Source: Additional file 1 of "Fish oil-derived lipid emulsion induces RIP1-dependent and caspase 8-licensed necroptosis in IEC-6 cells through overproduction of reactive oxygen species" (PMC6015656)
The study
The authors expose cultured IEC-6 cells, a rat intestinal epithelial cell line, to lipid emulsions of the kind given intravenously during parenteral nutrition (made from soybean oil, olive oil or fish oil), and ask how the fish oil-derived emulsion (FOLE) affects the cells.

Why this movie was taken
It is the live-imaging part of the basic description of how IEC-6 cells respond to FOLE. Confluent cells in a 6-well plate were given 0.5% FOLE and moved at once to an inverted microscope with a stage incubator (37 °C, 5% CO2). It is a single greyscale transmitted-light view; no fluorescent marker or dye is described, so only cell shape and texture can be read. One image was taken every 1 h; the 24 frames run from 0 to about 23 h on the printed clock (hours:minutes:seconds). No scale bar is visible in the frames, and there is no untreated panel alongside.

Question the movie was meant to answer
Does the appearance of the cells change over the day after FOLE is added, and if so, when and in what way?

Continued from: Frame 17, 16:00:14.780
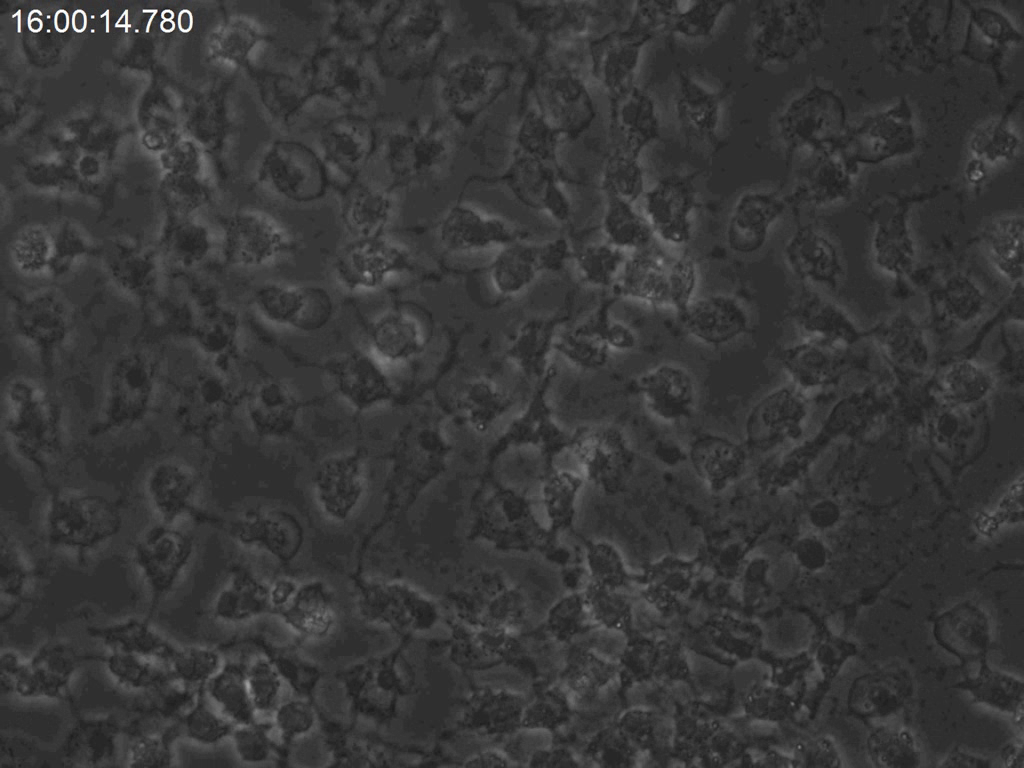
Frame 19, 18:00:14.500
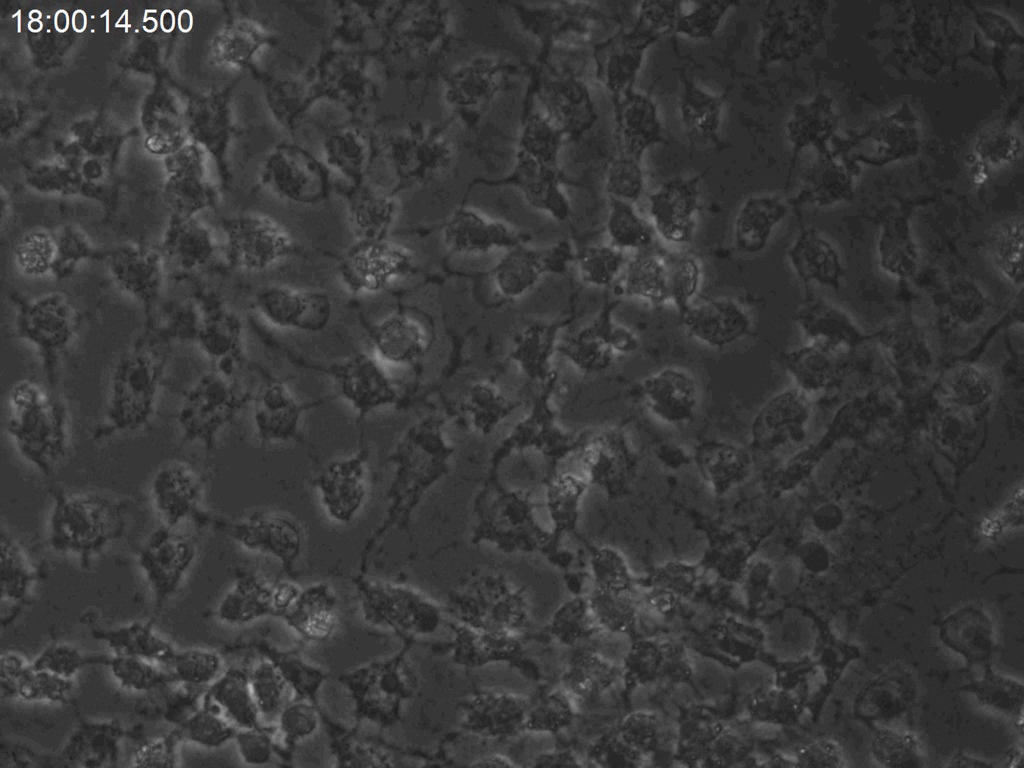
The IEC-6 remains keep deflating slowly, with no sign of recovery. At upper right, a rounded cell with a thin rim shrinks over two hours to a small, spiky granular clump. Below it, a pale bulge beside a dense cell body draws in by 17 h and is a compact granular oval by 18 h. A balloon left of centre also loses its round swelling, and several outlines near the top become ragged. These losses appear where neighbouring detail stays readable, so focus drift alone is an unlikely cause.

Membranes that have become leaky probably can no longer hold an osmotic gradient, so they settle around the cytoskeleton and organelles. The spikes probably mark old attachment points or retraction fibres rather than active protrusions, since bodies and connecting strands barely move. The bright, coarsely granular clumps at left and left of centre continue to brighten while other remnants stay dark, so refractile material, possibly lipid, is still gathering in or on them. A few outlined balloons persist, including one left of centre and another at right, so collapse is still staggered. No cell visibly respreads or divides, and the gaps stay open.

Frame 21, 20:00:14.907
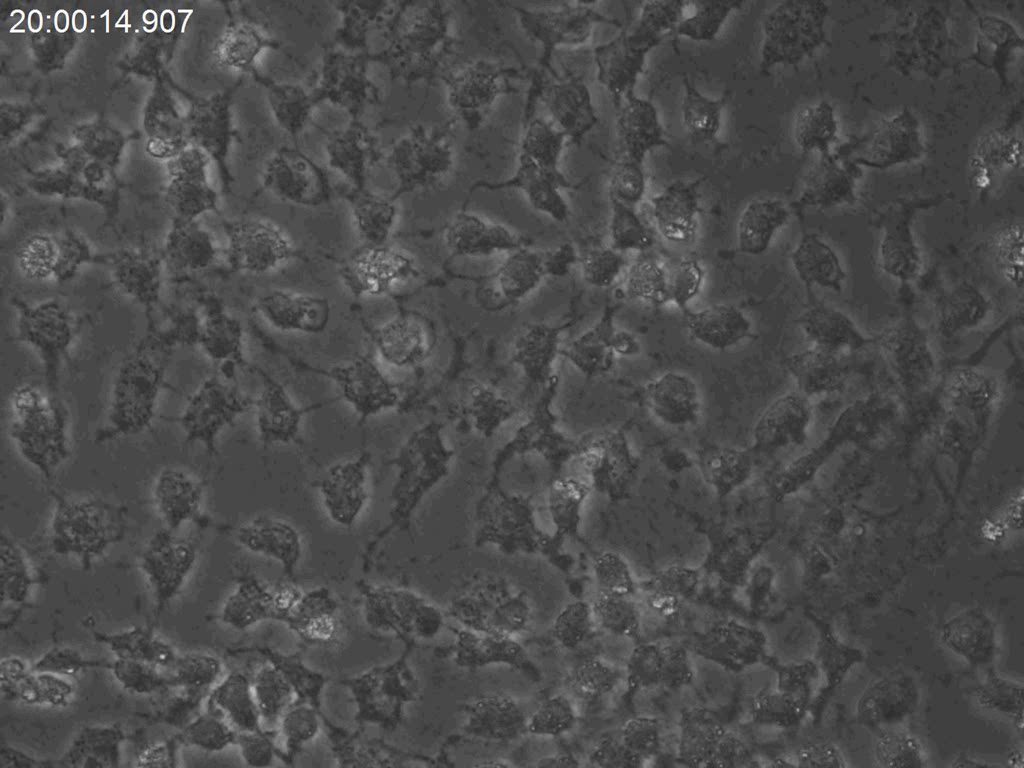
The IEC-6 remains go on losing their last swollen compartments one by one, without a general burst. A pale ringed cell near the right edge draws in and is a compact granular body by 20 h, and a swollen cell at lower left loses most of its smooth bulge. Slow leakage through failing membranes would do this cell by cell.

The two dense bodies at lower right, round since 6 h, alter at 20 h. The upper is still a dark disc, only smaller; the lower has lost its round outline and is now an angular dark patch with a bright ridge along one side. Condensed nuclei beginning to break down, or membrane-bound sacs giving way, would both fit, and a focus and illumination shift at 20 h exaggerates the change. The pale round blister beside them is fainter but still there.

The bright, coarsely granular clumps at left and left of centre stand out more than at 18 h, so refractile material, possibly pooled lipid or adhering emulsion, has kept building in these remnants. The central rimmed cell and a fainter blister below it persist. Most bodies and strands stay put, and no cell respreads.

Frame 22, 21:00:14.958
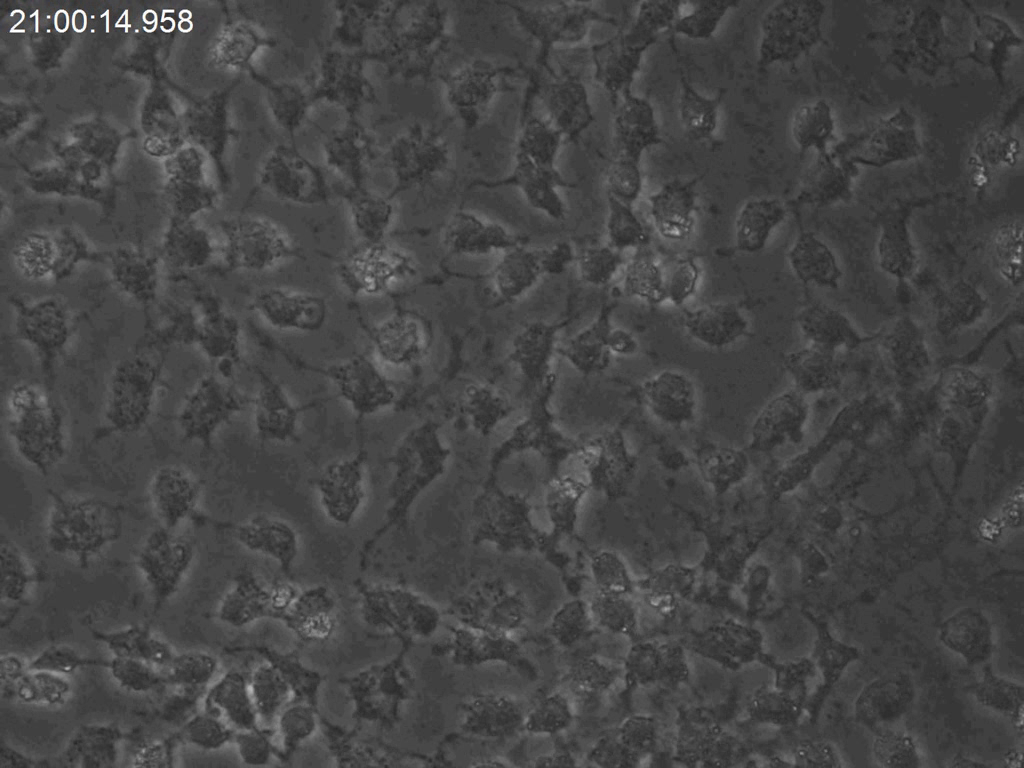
The IEC-6 remains are almost static over this hour. Nearly every granular body keeps its outline, and the thin strands joining them keep their attachment points; the whole field shifts slightly together, which is stage drift, not cell movement. Residual adhesions and cytoskeleton are probably holding the dead cells in place, with no working motility to rearrange them. The small net change since 19 h is no larger than over earlier two-hour spans, so the last deflations belong to a slow decline rather than a sudden breakdown.

The rimmed central cell and the pale blister below it persist, so a few membranes may still enclose fluid, though the blister could equally be a gap framed by strands. A small rounded bulge on a cell just right of the rimmed one is fainter, a possible minor deflation. Of the two lower-right bodies, the upper is still a small dark disc and the lower remains an angular patch that has not re-rounded; the pale blister beside them is clear again. The bright granular clumps persist. The gaps remain open, with no respreading.

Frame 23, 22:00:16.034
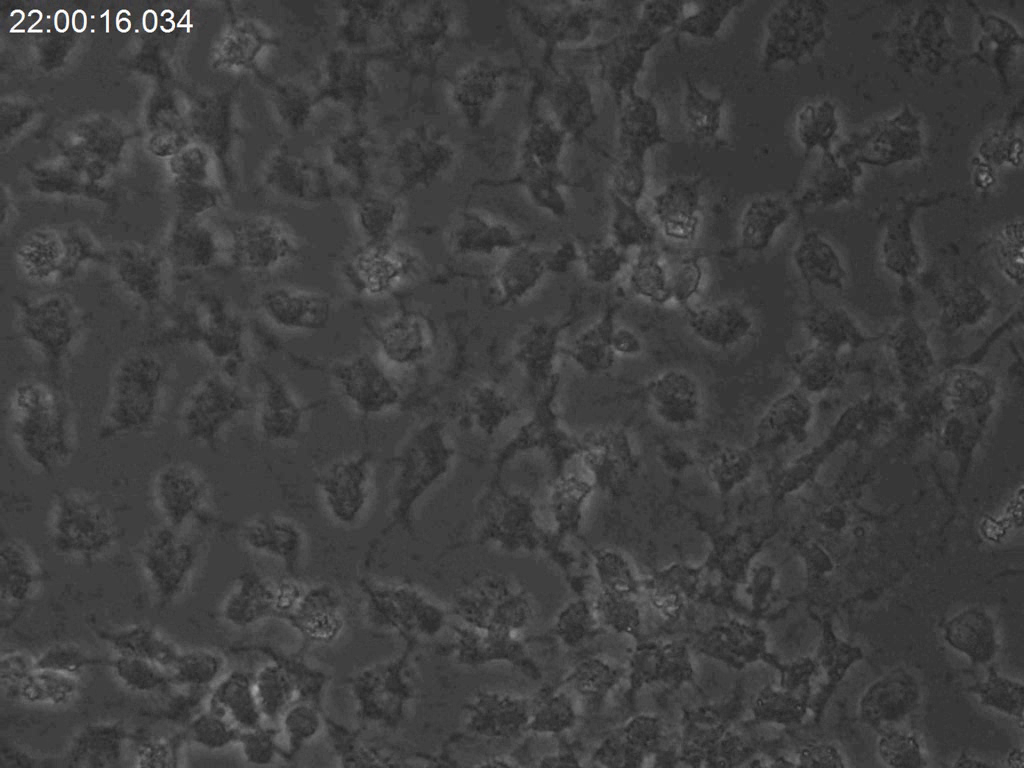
The IEC-6 remains are again almost static, as expected of dead cells with no working motility. Nearly every granular body and its main strands stay in place, apart from a small shift shared by the whole field. The left side has lost its crisp granules and rims, but it blurred together as focus changed, so this is not evidence that droplets dispersed or membranes burst there. The bright granular clumps on the left dim with the same focus change, so refractile material need not have been lost from them.

At upper right, a rounded cell becomes more notched, and a neighbour to its left loses some of its pale, swollen look. Both could be slow leakage through failing membranes, but the focus change makes this tentative. The rimmed central cell persists, and a small round bulge on a cell to its right is still distinct, which weakens my suggestion that it was deflating.

No cell respreads, divides or closes a gap. Residual adhesions probably still hold the dead cells down.

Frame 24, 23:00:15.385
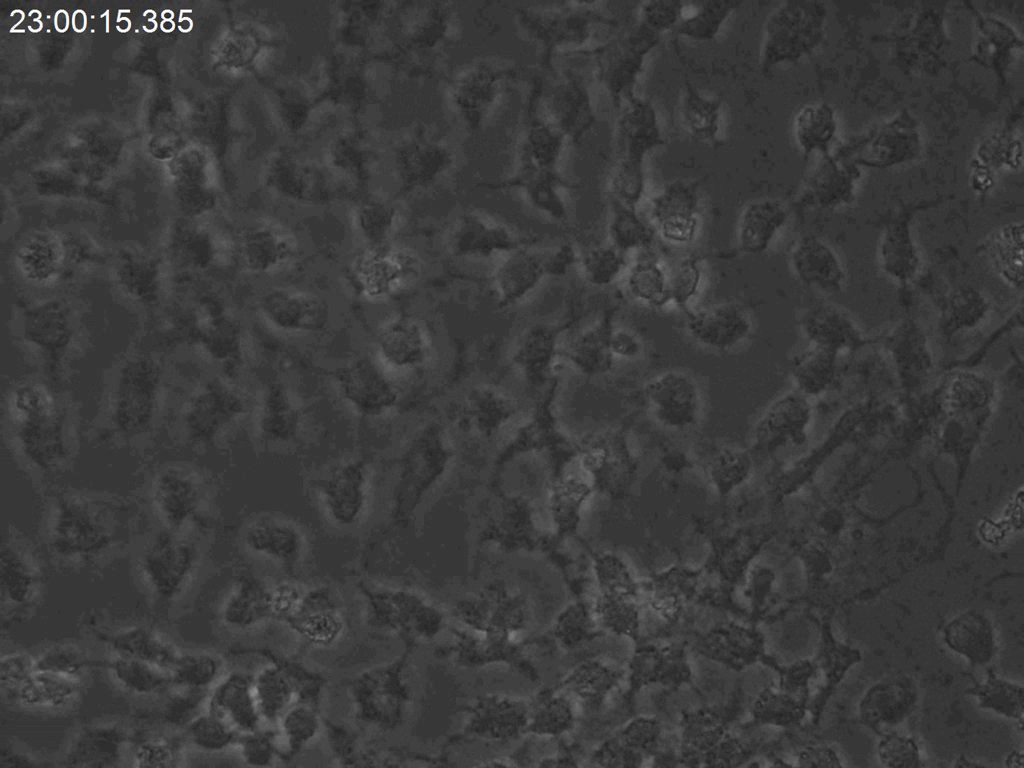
The IEC-6 remains end the day in the same collapsed state, with no visible recovery. Most granular bodies and their linking strands hold position, the gaps stay open, and the small round bulge right of centre persists. The left side loses texture and rims together as focus softens, so the weaker bright edge on a rounded cell left of centre is not firm evidence of deflation. Thin curved threads show more clearly at lower right; they are probably old retraction fibres coming into focus, since nearby bodies have not moved or respread.

Across the day, the sheet retracted at about 4-5 h, ballooned and lost cell bodies mainly between 6 and 10 h, then deflated slowly while a minority of remnants turned into refractile granular clumps. That sequence fits failed volume control and largely lytic death better than benign fat storage, although the late clumps could hold pooled lipid. Lipid peroxidation remains a plausible trigger, but without untreated cells or a viability dye, neither the emulsion's role nor the death pathway is proven here.

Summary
IEC-6 epithelial cells stay flat through adhesion to substrate and neighbours, and hold their volume through ion pumping across an intact membrane. Both appear to fail here. The confluent sheet stays attached through 3 h, its cells still shifting against one another and looking more granular. At 4-5 h many cells draw in, with thicker bodies and tapering processes, probably as contractile tension outpaces adhesion. At 6 h cells at lower centre and right lose their outlines, leaving dense bodies and granules, while the first pale, thin-walled balloons appear at the top and right; similar collapse reaches the left side by 7 h. By 10 h balloons sit on nearly all remaining cells, as expected if water enters and the membrane lifts off its cortex, and relative movement has almost ceased since about 8 h. Most balloons then deflate unevenly through about 20 h, leaving shrunken granular bodies tethered by strands, while a minority of remnants become bright, coarsely granular clumps. From 21 to 23 h almost nothing changes, and no respreading or division is visible. Lytic death is the likeliest reading; peroxidation of the emulsion's polyunsaturated fatty acids is a guess at its cause. In a tumour cell line, vitamin E blocked killing by DHA (PMC3180408), yet fish oil emulsions also carry vitamin E (PMC4423466), so the balance cannot be assumed.

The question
Yes, the cells' appearance changes profoundly. The movie answers when and how clearly, but only partly answers what the emulsion does. The 0 and 1 h frames show a flat sheet; 4-5 h shows retraction; 6-7 h shows loss of cell bodies and the first balloons; 7-10 h shows ballooning throughout; 13-20 h shows mostly deflation, gradual and without a final burst; 21-23 h shows a static end state. Early granularity at 3-4 h could be lipid uptake, but is weak evidence because focus and image detail vary. Hourly sampling limits the timing of fast events. With no untreated panel, emulsion effects cannot be separated from handling or stage conditions, and without a viability dye death is inferred from shape and stillness.

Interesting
First, visible collapse appears at lower centre and right by 6 h, then at left by 7 h. Damage might spread between cells, as ferroptosis does elsewhere through membrane contacts (PMC11947162) or as waves at about 5.5 µm per minute (PMC11639682), or local dose or density might differ. I am fairly sure of the staggering, unsure of spread. Test with minute-scale imaging, a lipid peroxidation sensor and ferrostatin-1, beside untreated wells.

Second, many balloons persist for hours before deflating, suggesting membranes that pass ions and water but retain larger solutes. In ferroptosis elsewhere, nanometre pores drive osmotic swelling that osmoprotectants delay (PMC8167089). Swelling is clear; its mechanism is not. Test with propidium iodide, dextrans of graded size, osmoprotectants and inhibitors of caspases or necroptosis.

Third, some remnants turn into bright granular clumps between about 13 and 20 h while their neighbours stay dark. I am fairly sure this is local and not just focus, but the material could be pooled lipid droplets, adhering emulsion or other debris. Test with a neutral lipid stain and labelled emulsion. The tethering of the remains, by retraction fibres or cell-cell links, also deserves actin and E-cadherin staining.

